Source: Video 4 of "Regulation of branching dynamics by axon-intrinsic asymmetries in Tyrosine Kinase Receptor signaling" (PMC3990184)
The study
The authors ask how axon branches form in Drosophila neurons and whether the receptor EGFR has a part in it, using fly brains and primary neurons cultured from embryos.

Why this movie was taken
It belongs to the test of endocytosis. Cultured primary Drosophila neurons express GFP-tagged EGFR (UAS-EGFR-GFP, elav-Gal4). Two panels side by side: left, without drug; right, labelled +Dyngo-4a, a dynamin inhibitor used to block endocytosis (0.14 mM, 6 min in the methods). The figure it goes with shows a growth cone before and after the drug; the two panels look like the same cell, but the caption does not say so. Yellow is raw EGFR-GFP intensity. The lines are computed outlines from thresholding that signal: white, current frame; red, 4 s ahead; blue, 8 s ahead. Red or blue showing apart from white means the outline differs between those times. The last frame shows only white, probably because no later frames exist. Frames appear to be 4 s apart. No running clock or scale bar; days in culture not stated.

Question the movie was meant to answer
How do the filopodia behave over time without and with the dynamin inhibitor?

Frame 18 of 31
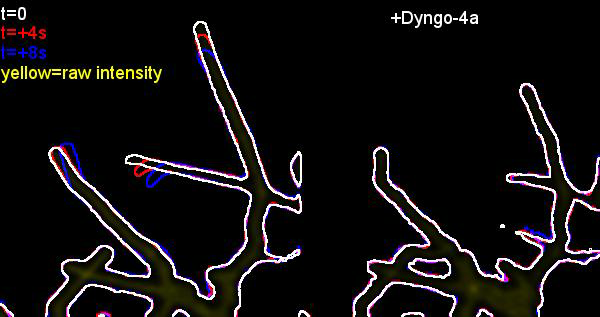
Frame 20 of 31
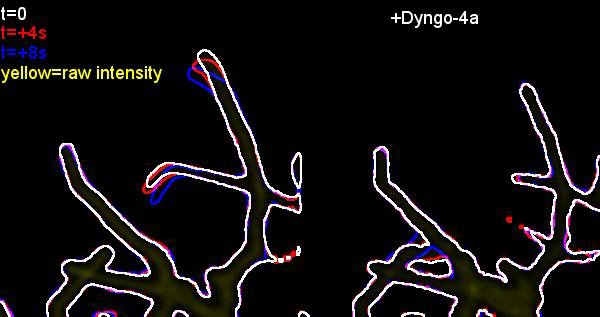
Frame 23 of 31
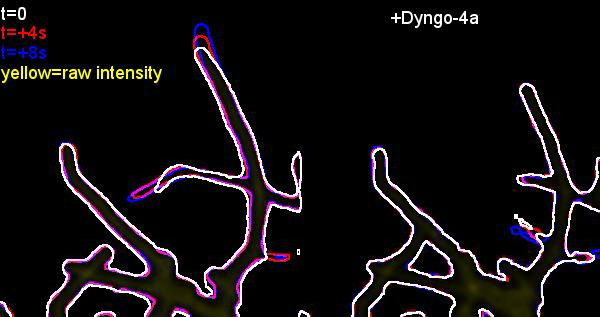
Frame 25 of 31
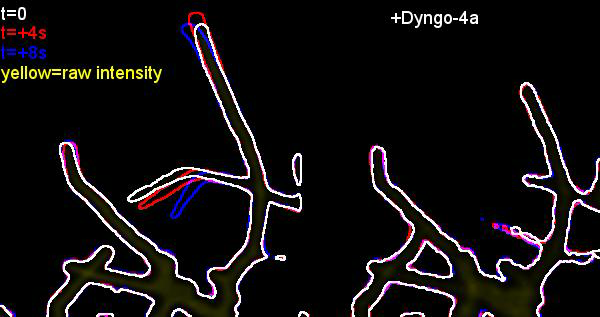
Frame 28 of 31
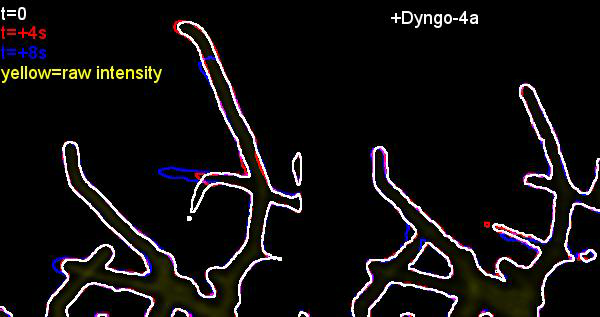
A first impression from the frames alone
One persistent bend appears to travel toward the base while the arm beyond it swings. Seen: the bend starts near the tip at about frame 18 and lies progressively closer to the shaft up to frames 27-28. It is still present in frames 24-25, when the arm swings outward and the process looks partly unfolded. My notes treated this as two fold-unfold cycles; it may be one hinge that drifts basally while the distal arm pivots. By eye, its drift is of the same order as the tip advance of the longest filopodium. Inference: a weak point fixed in the actin bundle could be carried rearward by retrograde flow while the tip keeps adding length, so the hinge would be a natural flow marker. Retrograde flow in filopodia is established knowledge, but actin is not imaged here. A hinge that rolls as the arm rotates in 3D would also fit.

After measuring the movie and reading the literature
Some filopodium bends slide toward the cell
In one thin protrusion of a cultured fly neuron a single bend slid steadily toward the cell for 36 seconds while the part beyond it swung; in all, 3 of 8 bends traced in four movies moved this way, and what moves them is not known.

What cannot be shown comes first: no actin is labelled, so the idea that retrograde flow carries the bend cannot be tested directly, and the one indirect test is mixed.

The movement itself is real. In the untreated panel a side process grows straight until frame 18, then acquires one sharp bend. From frame 19 to 28 the bend's distance from the base falls at every step, 95 to 37 px, about 5.6 px per 4 s frame. Its angle never drops below 38 degrees, even when the arm swings outward in frames 24-25, so this is one persistent hinge rather than two fold cycles. The arm beyond it lengthens to frame 26 while total projected length stays roughly level. The arm also moves in depth: its projected length doubles in one step, and it vanishes and returns straight at frames 29-30.

Travel is not general. Of 8 bends traced in four movies, 3 travel basally: this one, a folded filopodium in Video 2 (192 to 115 px), and more weakly a bend in Video 1 (23 to 11 px). Four stay put: one beside the moving bend, one under Dyngo, one in Video 1 and one in Video 3. One is unclear. The static bends also show that drift and the tracker do not produce travel.

Does the shaft carry the hinge? In Video 2, brightness texture well behind the hinge moves at close to hinge speed in 3 of 12 overlapping windows, all in later frames. In the earliest windows it stays still while the hinge moves 2.8-3.9 px per frame, though the method recovers an artificial shift of that size. Windows nearer the base gave intermediate speeds, 1.5-2, and late windows sometimes conflict in sign. The texture is EGFR-GFP, on membrane or vesicles, and need not follow actin. A bend that passes along the bundle without carrying it, as in twisting or buckling, is therefore at least as likely as a carried hinge, and swinging in depth contributes.

The source paper scores filopodia as static or dynamic and measures EGFR-GFP; Figure 6, Figure 5 with both supplements and Figure 4 do not treat bends as moving (text). The nearest paper opened follows kinks and basally propagating waves in hippocampal filopodia (PMC9068697). What remains new is a measured hinge track in fly neuron filopodia: a new case of a known kind. Actin speckles and the hinge in one filopodium, imaged in 3D, would decide the cause.

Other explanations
1. Bend passing along the bundle as a wave or twist-driven buckle, material not carried: 0.35. For: early Video 2 texture stays while the hinge moves; rotation and buckling are established (PMC8960877). Against: late Video 2 texture moves with the hinge (3 of 12 windows).
2. 3D swinging as the main cause of apparent drift: 0.2 (as a contributor: 0.9). For: distal length jumps 26 to 51 px in one step; arm vanishes and returns straight at frames 29-30; Video 2's arm leaves and regains focus. Against: foreshortening alone needs the proximal part to tilt by about 67 degrees; Video 2's shaft stays in focus as its hinge moves.
3. Retraction drawing the bend in: 0.1. Total projected length holds to frame 26.
4. Two separate fold cycles: 0.05. Against: continuous position, angle at least 38 degrees.
5. Drift, threshold or tracker artefact: 0.02. Against: registration, static bends under the same tracker.
Carried hinge (0.3) completes the set; 1, 2 and 3 can co-occur with it, so these are rough weights.

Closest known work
Nearest: PMC9068697 (opened, passages), rat hippocampal growth cones: kinks, waves and inflection points followed frame by frame in filopodia, with cofilin and actin imaged; waves propagate down the cofilin-rich base, bends lie at the fascin/cofilin transition. Same: a persistent bend followed in a neuronal filopodium while the distal part swings; a wave running basally. Different: no plotted travel of a hinge from near the tip down a free filopodium in the passages read.
PMC8960877 (opened, passages), non-neuronal cells: filopodia twist, rotate, bend and buckle; attached beads move inward at 150 +/- 131 nm/s. No hinge-against-flow comparison in the passages read.
PMC2910478: searched inside, no match. PMC3605414, PMC3065487: search hits only.
Left as new: a measured track of hinge position and arm length in fly neuron filopodia, for a minority of bends (3 of 8).

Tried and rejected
- My first draft called the Video 2 hinge and texture speeds a near match. Its windows could include the hinge edge; clean windows cut support to 3 of 12, so the claim was lowered.
- First draft counted Video 1's middle bend as drifting with its bright spot. The spot does move, 22 to 16 px over frames 22-28, but traced bend position is nearly still.
- Video 2 cross-correlation gave only -0.5 to -2 px/frame. Windows closer to the base, frames 9-15 and 8-13, gave -1.5 and -2, above shuffles but slower than the hinge.
- More Video 2 fixed windows gave conflicting speeds, including +4.5 and +5.25: the texture method is unstable late on, when frames differ most.
- Main-movie width and brightness marks: too dim, inconclusive.
- Half-maximum end detector failed on Video 2 and was replaced by a steepest-fall tracker.
- Rigid rotation of a fixed-angle arm about the shaft: axial part changes 47-48 to 13 px.
- Drug effect not tested: one cell, one bend traced in the Dyngo panel.

